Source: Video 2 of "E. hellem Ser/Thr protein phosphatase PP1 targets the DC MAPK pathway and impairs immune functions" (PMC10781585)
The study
The authors infect C57BL/6 mice with the microsporidian Encephalitozoon hellem, an intracellular parasite, and test what this does to the host's dendritic cells (DCs). One test is to add fluorescent bacteria to DCs isolated from uninfected or E. hellem-infected mice and look at how the cells handle them.

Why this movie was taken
It is one of four movies accompanying the phagocytosis test. From its caption and its place in the series it appears to show the control, DCs from uninfected mice, at closer range; the caption itself does not name the group. GFP-labelled Staphylococcus aureus (green) was added to the DC culture at 20 bacteria per cell. Green is overlaid on a grey transmitted-light image of the cells. Single panel, 20 frames, scale bar 2 µm. No clock is printed and the frame interval is not stated; whether the frames are successive times or focal planes is not stated either.

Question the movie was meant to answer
Where are the green bacteria relative to the DCs, and how do cells and bacteria look from frame to frame?

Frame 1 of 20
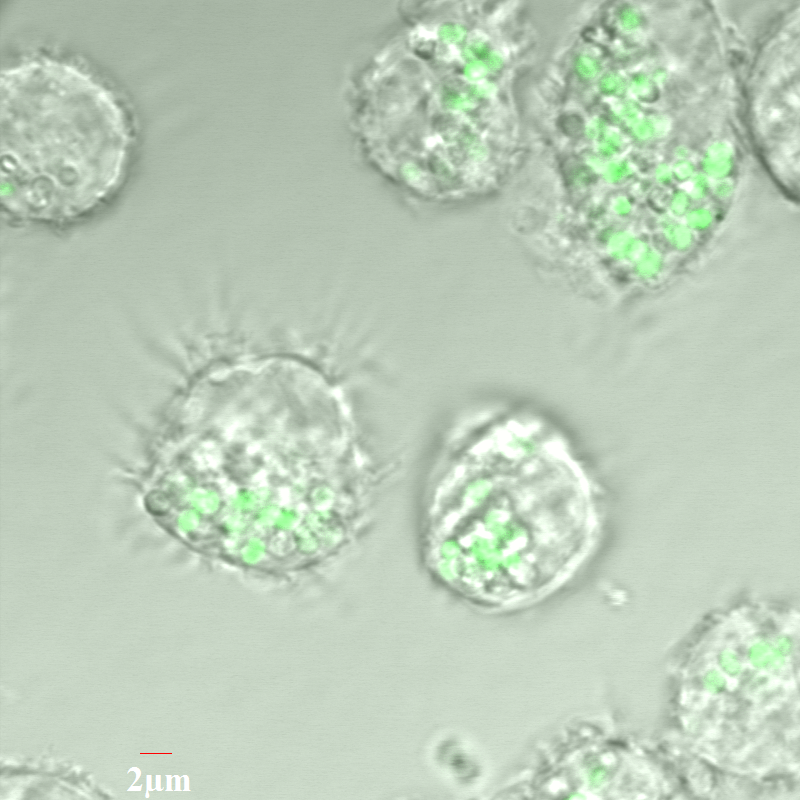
The dendritic cells, probably from uninfected mice, have already taken up or tightly bound many GFP-*S. aureus*. DCs survey tissue, bind microbes through pattern-recognition and opsonin receptors, and push actin-driven membrane around them. The resulting phagosomes fuse with endosomes and lysosomes, and in DCs proteolysis is typically slow enough to preserve peptides for presentation to T cells (PMC2914042). The experiment asks whether *E. hellem* infection alters this handling; these cells appear to set the baseline.

Fluorescent cocci about 1 µm across lie within the outlines of most DCs, while the medium between cells has almost none. The exception is a blurred, faintly GFP-positive pair beside the DC at the lower edge, probably free cocci out of focus. Loads differ widely: one large DC carries dozens, while a neighbour at the field's edge shows barely one. In the two central cells the cocci crowd into granular, vesicle-rich cytoplasm, leaving a smoother region that is probably the nucleus. That favours phagosomes over surface attachment, although one plane cannot exclude bacteria lying above or below the cell. Some similar-sized round bodies lack GFP; they may be vacuoles, cocci whose GFP has been quenched or degraded, or cocci that carried little GFP to begin with. Fine projections still radiate from one central DC, and the cell borders look intact, with no obvious lysis.

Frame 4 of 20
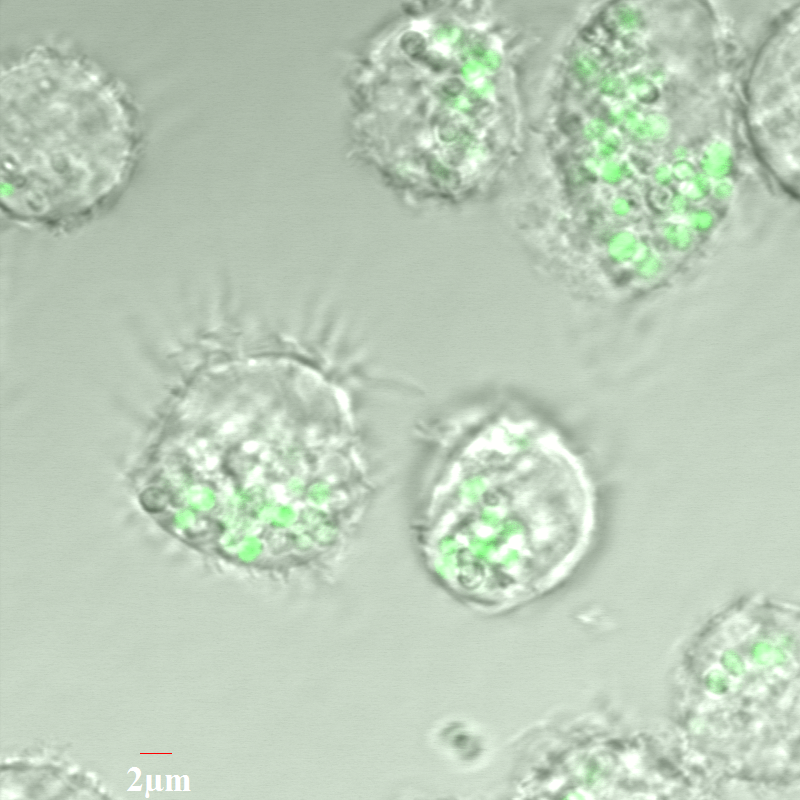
The DCs keep hold of their *S. aureus* while their surfaces stay active. In the two central cells, GFP cocci shift only fractions of a micron within the granular cytoplasm and stay in the same clusters, whereas a loose, GFP-negative particle beside them wanders about 2 µm. This strengthens the case that the bacteria are confined, probably in phagosomes held by crowded cytoplasm and cytoskeleton, although firm surface binding would also hold them. I see no clear new capture or release.

The left central DC's fine projections change arrangement, and a long one now reaches toward its neighbour, whose facing edge has become more ragged. Actin remodelling probably drives this, as in DC membrane sampling generally.

The bacteria are already dimming: total GFP falls by roughly 15%, most clearly in the upper DC and its heavily loaded neighbour and little in the central pair. Bleaching by repeated imaging, focus drift and quenching inside phagosomes would all do this. In the upper DC a faint coccus fades as the smooth, nucleus-like region gives way to granular texture, so focus probably contributes there. A GFP-negative, ring-like body also becomes distinct beside the right central cell's cocci. The particle's wandering shows that time passes between frames, but does not exclude focal stepping.

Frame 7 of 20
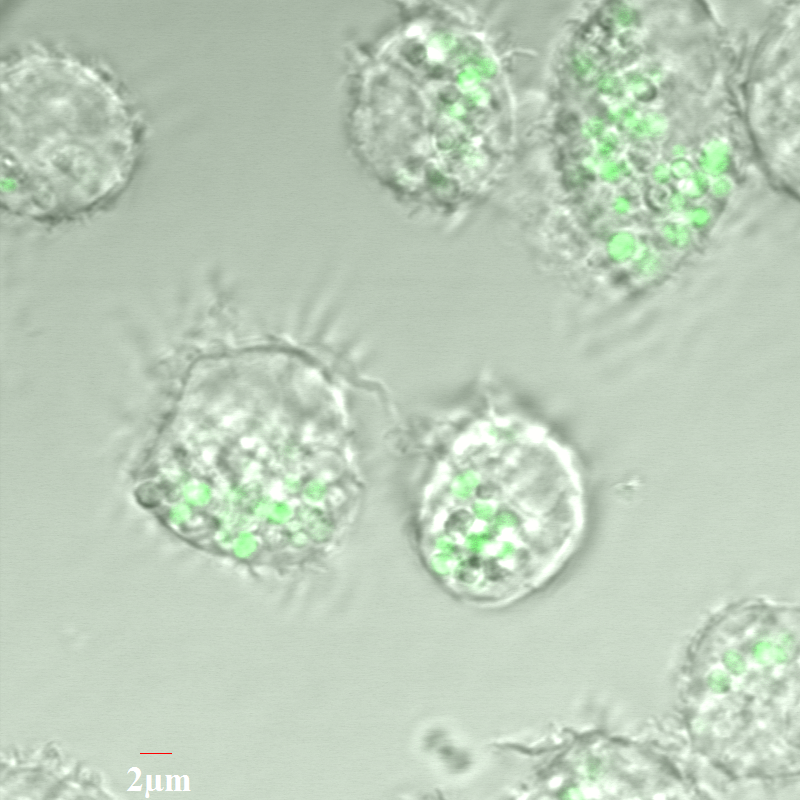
The DCs are remodelling their surfaces while their *S. aureus* load stays put. The left central DC's long projection, straight at first, bends down by the current frame toward the neighbour's ragged, veil-like edge; touching is possible, but I cannot confirm a contact. A DC at the lower edge spreads a long ruffled extension, and the upper DC's side shows a fine new spike. Actin turnover probably drives this, as in the probing and sampling DCs are known for.

The right central cell shifts about half a micron and its GFP cocci move with it, keeping their arrangement. That fits phagosomes anchored in cytoplasm, though surface-bound cocci would also ride along. By contrast, what is probably the same loose particle drifts nearly 9 µm past this cell uncaptured.

In this DC, one GFP-negative rounded body sharpens while another blurs, and the upper DC's smooth nucleus-like region reappears. Both suggest small focal or intracellular shifts. The cocci stay in place but total GFP falls by about another 13%. A gradual loss spread over several cells fits bleaching better than digestion, which should remove individual cocci at different times, though neither is proven.

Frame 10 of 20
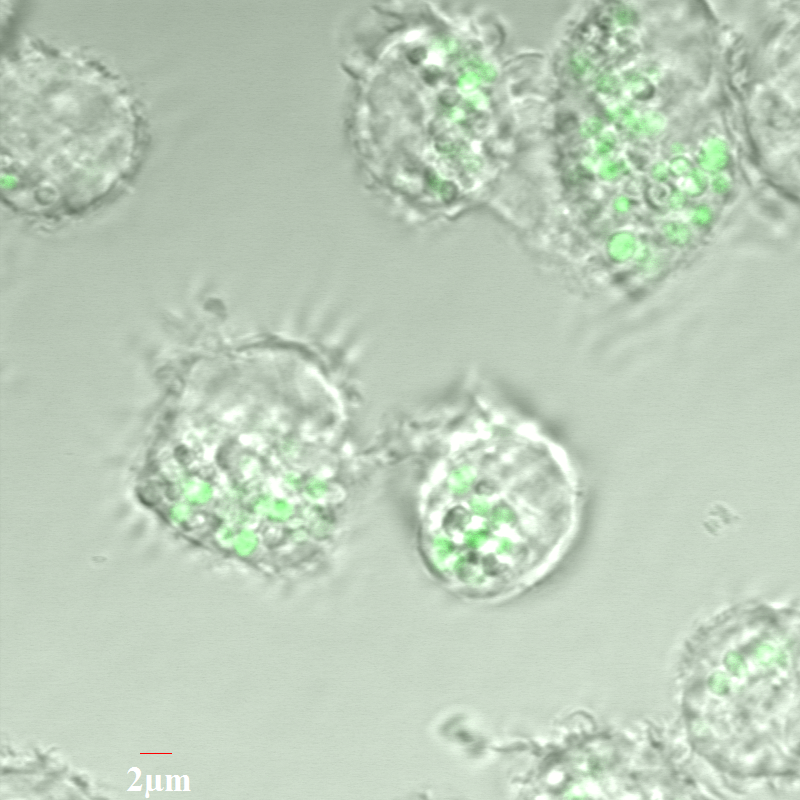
The two central DCs now appear joined by a bridge of thin membrane, built mainly by the right cell. Its veil-like edge lengthens stepwise across the roughly 4 µm gap, while the left cell's long bent projection shortens or leaves focus. This supports the contact I left open earlier, though one plane cannot distinguish touching from overlapping membranes. Actin-driven protrusion is the likely cause; nothing shows cargo passing across. The upper DC raises folds and loop-like ruffles beside its heavily loaded neighbour, where a thin sheet also spans the gap.

The GFP-*S. aureus* clusters keep their arrangement, so surface activity is not visibly redistributing the load, but the gradual dimming continues: total GFP is down by roughly a third since frame 1. GFP-negative rounded bodies sharpen among the clusters, as focal shifts or vacuole movement could explain.

At the lower edge, a blurred, faintly GFP-positive pair now lies against the tip of a DC's extension. It is probably two *S. aureus* cocci slightly out of focus, hovering within reach of this DC since the start. This may be the beginning of a capture, but the pair has not been engulfed. The other, GFP-negative loose particle drifts about 6 µm farther away.

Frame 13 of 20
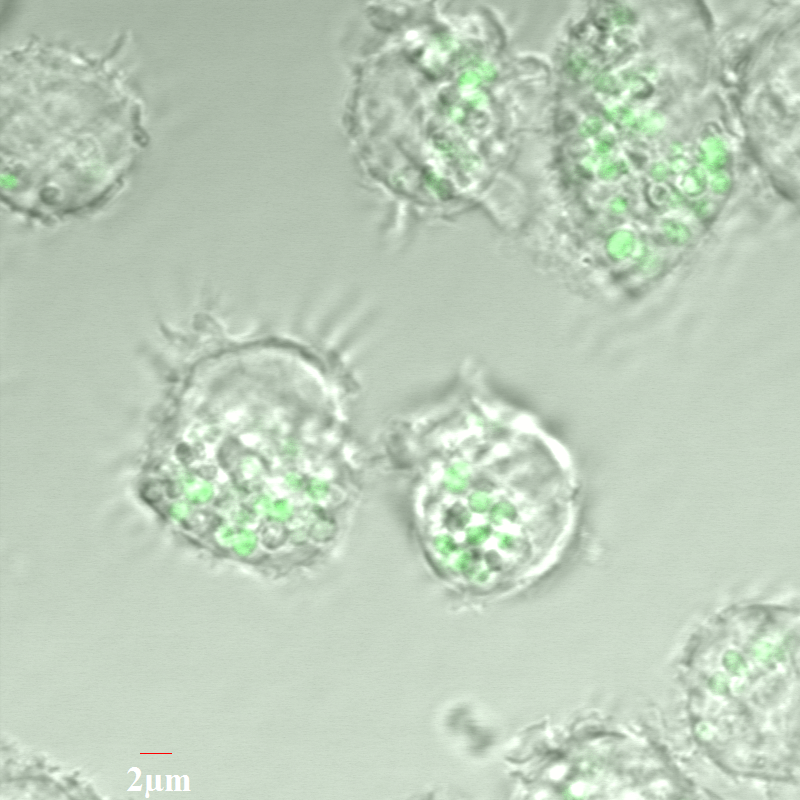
The DCs are withdrawing some probes while extending others, so both contacts seen earlier look transient. The right central cell's veil shortens over successive frames and gathers into a compact knob at its side; at most a faint strand still spans the gap to its neighbour. At the lower edge, the DC's extension pulls back and leaves the faint coccus pair behind, so the capture I raised as possible did not follow. Meanwhile, fine spikes lengthen on the upper-left DC and beneath the upper DC. Probably actin-driven protrusions retract when contact is not stabilised.

What is probably the same loose GFP-negative particle returns about 8 µm in progressively larger steps and now lies against the right central cell. No projection visibly reaches for it, so diffusion or fluid flow is likelier than active capture; binding is unproven.

The GFP-*S. aureus* clusters keep their arrangement as their overall dimming continues. One coccus near the margin of the heavily loaded DC loses more than half its signal, while its close neighbours fade far less. Local quenching or degradation in its phagosome could do this, but so could a small tilt out of the focal plane. Sharper cocci in the central cells and a faint one appearing in the lower-right DC point to such a focal shift rather than new uptake.

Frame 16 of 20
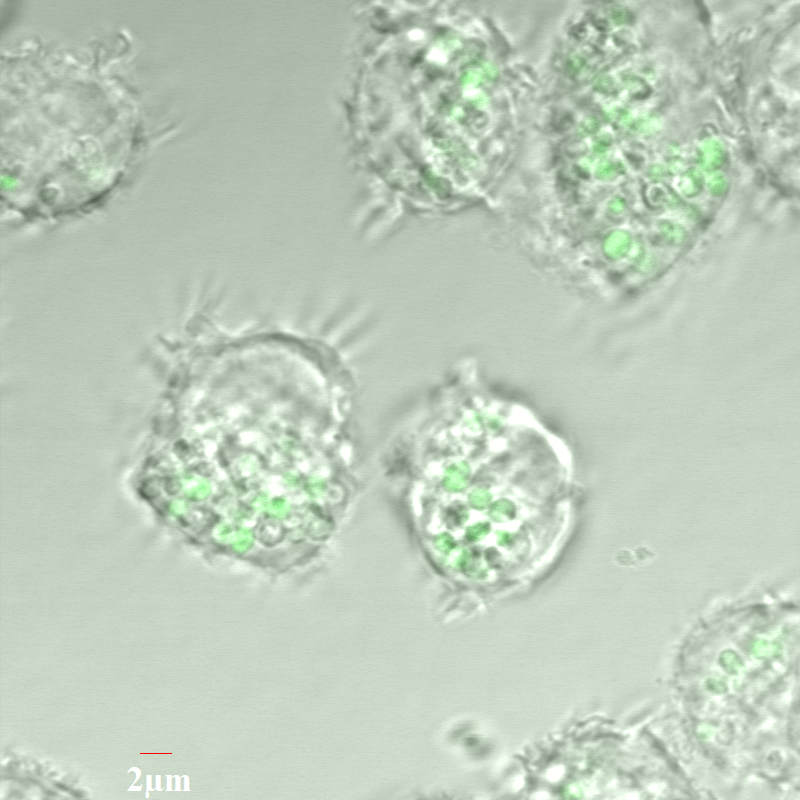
The DCs keep exchanging one set of probes for another while holding their *S. aureus*. The right central cell's side knob narrows to a wedge and then a frayed tuft, while a small cluster of projections beneath it lengthens to about 2 µm. The upper-left DC's spike curls into a hook and a new straight one appears lower on its flank. Between the upper DC and its loaded neighbour, the loop-like ruffle collapses, while at the lower edge a thin sheet comes to fill the gap between two other DCs. This asynchronous turnover probably reflects local actin assembly and retraction.

A very fine strand still crosses between the two central cells, straighter and clearer than before. It may be a tether left as the veil withdrew, so their contact may not be completely lost.

The loose GFP-negative particle moves between 2 and 3 µm away from the right central cell, arguing against stable binding there. The faint coccus pair also remains free.

GFP clusters keep their arrangement, and total signal is now about half that in frame 1, still without cocci visibly leaving the cells. Clearer cocci near the right cell's top, like the sharper ring at the left cell's margin, probably reflect focus rather than uptake.

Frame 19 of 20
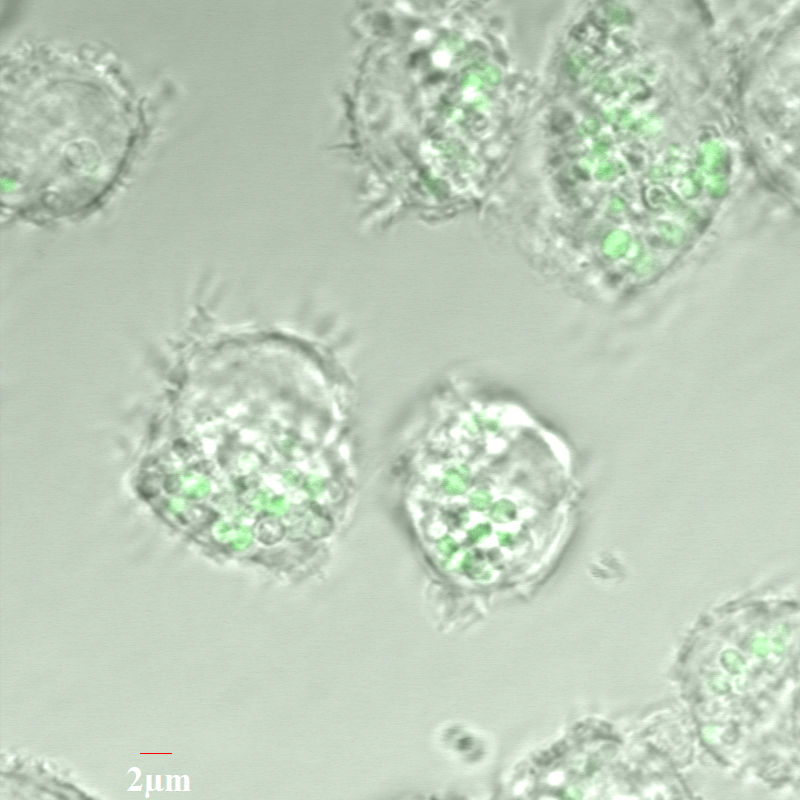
The DCs continue to exchange one set of probes for another without visibly moving most of their *S. aureus*. The right central cell flattens its top knob into a low, ragged rim while the tuft beneath it spreads and lengthens slightly. The upper-left DC's hook curls into a loop and then merges into a ruffled edge, and its straight spike bends along the flank and shortens. At the lower edge, a spike gives way to a broader ruffle against the neighbouring DC, and a curved flap at that DC's other side, arched over a bright round body, folds away. Local actin turnover and membrane folding probably explain these asynchronous changes; I cannot tell whether the flap enclosed anything.

The fine strand between the central cells persists, thin but traceable across the gap in every frame of this interval. A residual tether therefore remains possible, although a fibre lying above or below the cells would look the same. The loose particle moves away, swings back about 4 µm to near the right cell, then shifts off again, which fits drift better than capture.

GFP clusters largely keep their arrangement while dimming slowly. A bright body appears beside one coccus in the right cell; it is so refractile that the overlay would hide any GFP in it, so focus or vacuole movement is the safest reading.

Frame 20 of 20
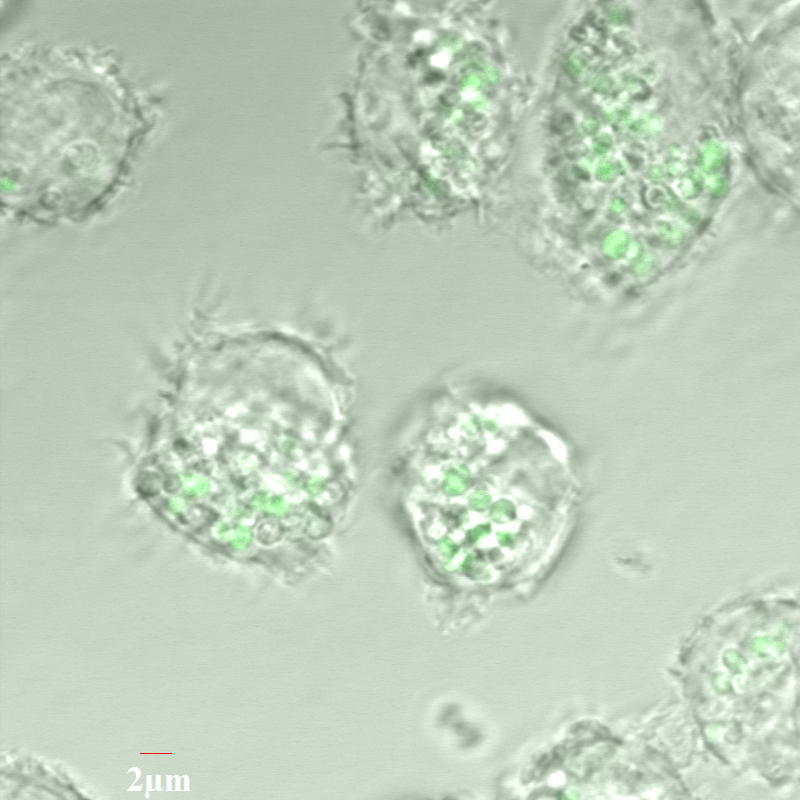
The DCs end the sequence still carrying their *S. aureus*, with only small surface changes in this last step. The GFP cocci in the central and upper cells keep their positions, with little change in brightness since the previous frame, while the cell margins change around them. The tuft beneath the right central cell persists with its strands rearranged, and the upper-left DC's rim frays into short spikes. The fine strand still leaves the left central cell's flank, its base now opened into a narrow loop, and crosses much of the gap, but I cannot see whether it reaches the right cell. Local actin turnover remains the likeliest cause.

The two loose bodies stay free: the GFP-negative one drifts about 1.5 µm farther from the right cell, while the faint coccus pair shifts about 1 µm, turns and blurs, and its weak GFP almost disappears with focus.

Across the movie, the load is stably cell-associated and probably largely phagosomal, while total GFP falls by about half. That loss is gradual and spread over most cells, so bleaching is a sufficient explanation and digestion is not shown. No complete uptake or release is seen, so these frames show bacteria being retained after capture, not how fast DCs ingest or kill them.

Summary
Dendritic cells bind microbes, wrap them in actin-driven membrane and typically process them slowly in phagosomes, preserving peptides for T cells. Here *S. aureus* capture had mostly happened before frame 1. Throughout frames 1-20, nearly all GFP cocci stayed within DC outlines, mostly clustered in granular cytoplasm away from a smooth, probably nuclear region. When the right central cell shifted (by frame 7), its cocci moved with it, as a phagosomal load would.

The cell surfaces were far more active. The left central DC extended a long, bending projection by frame 7, and its neighbour raised a veil across the gap by frame 10. That veil had withdrawn to a knob by frame 13, and a fine strand remained visible in the gap from frame 16 to frame 20. At the lower edge, a DC's extension reached a free coccus pair by frame 10 but withdrew by frame 13 without taking it in. Other spikes, ruffles and tufts came and went independently, probably through local actin turnover.

Total GFP fell steadily from the first frames, by roughly a third at frame 10 and about half at frame 20, while cocci kept their places. Free bacteria in the companion control movie, which surely sit outside phagosomes, also dim by about a third or more over 20 frames, so bleaching probably explains much of it. With no known interval, I can give frame numbers but no rates.

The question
Largely answered for position, only partly for fate. The GFP bacteria are almost all cell-associated: about 99% of the fluorescent area lies within DC outlines, the visible exception being one faint, out-of-focus pair beside a lower DC. Loads range from about one visible coccus to dozens per DC. Clusters largely keep their arrangement while cell edges remodel and the GFP dims, and DC borders stay intact. Their burial in granular cytoplasm and movement with the cell favour internalisation, but one plane without a membrane or outside-only label cannot prove it. Wandering particles and changing projections show that time passes, although focus also drifts. No complete uptake or release is visible, digestion cannot be separated from bleaching and focus, and this movie alone cannot show any effect of *E. hellem*.

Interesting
1. Round bodies of coccus size without visible GFP sit among GFP cocci (rings in the left central DC, frames 13-20), and one coccus in the loaded DC loses more than half its signal between frames 10 and 13 while close neighbours fade far less. In neutrophils, phagosomal oxidants switch off GFP in *S. aureus* (PMC9900177), so DC phagosomes might do the same. But free GFP-less cocci also occur in the companion control movie, so some bacteria may never have been bright, and vacuoles or focus remain possible. Confidence is low. Test with a stable second bacterial dye, LysoTracker, and oxidase or acidification inhibitors, using z-stacks and free bacteria as the bleaching control.

2. One GFP body in the loaded DC is about 2 µm across, larger than neighbouring cocci (frames 7-20). A rounded outline of the same size shows in transmitted light, so an out-of-focus coccus is unlikely. It may be a tight cluster, a swollen or dividing coccus, or GFP leaked into a phagosome. The size is fairly certain, its cause is not. Test with a cell-wall stain and LAMP1 in super-resolution or electron microscopy.

3. Neighbouring DCs form a transient membrane bridge (frames 9-13), and a fine strand stays in the gap to the end. It could be chance probing, a retraction fibre or a route for sharing antigen. I am moderately sure of close approach, and have no evidence of transfer. Test by co-culturing DCs with differently labelled membranes and one group preloaded with bacteria, with or without actin inhibition.

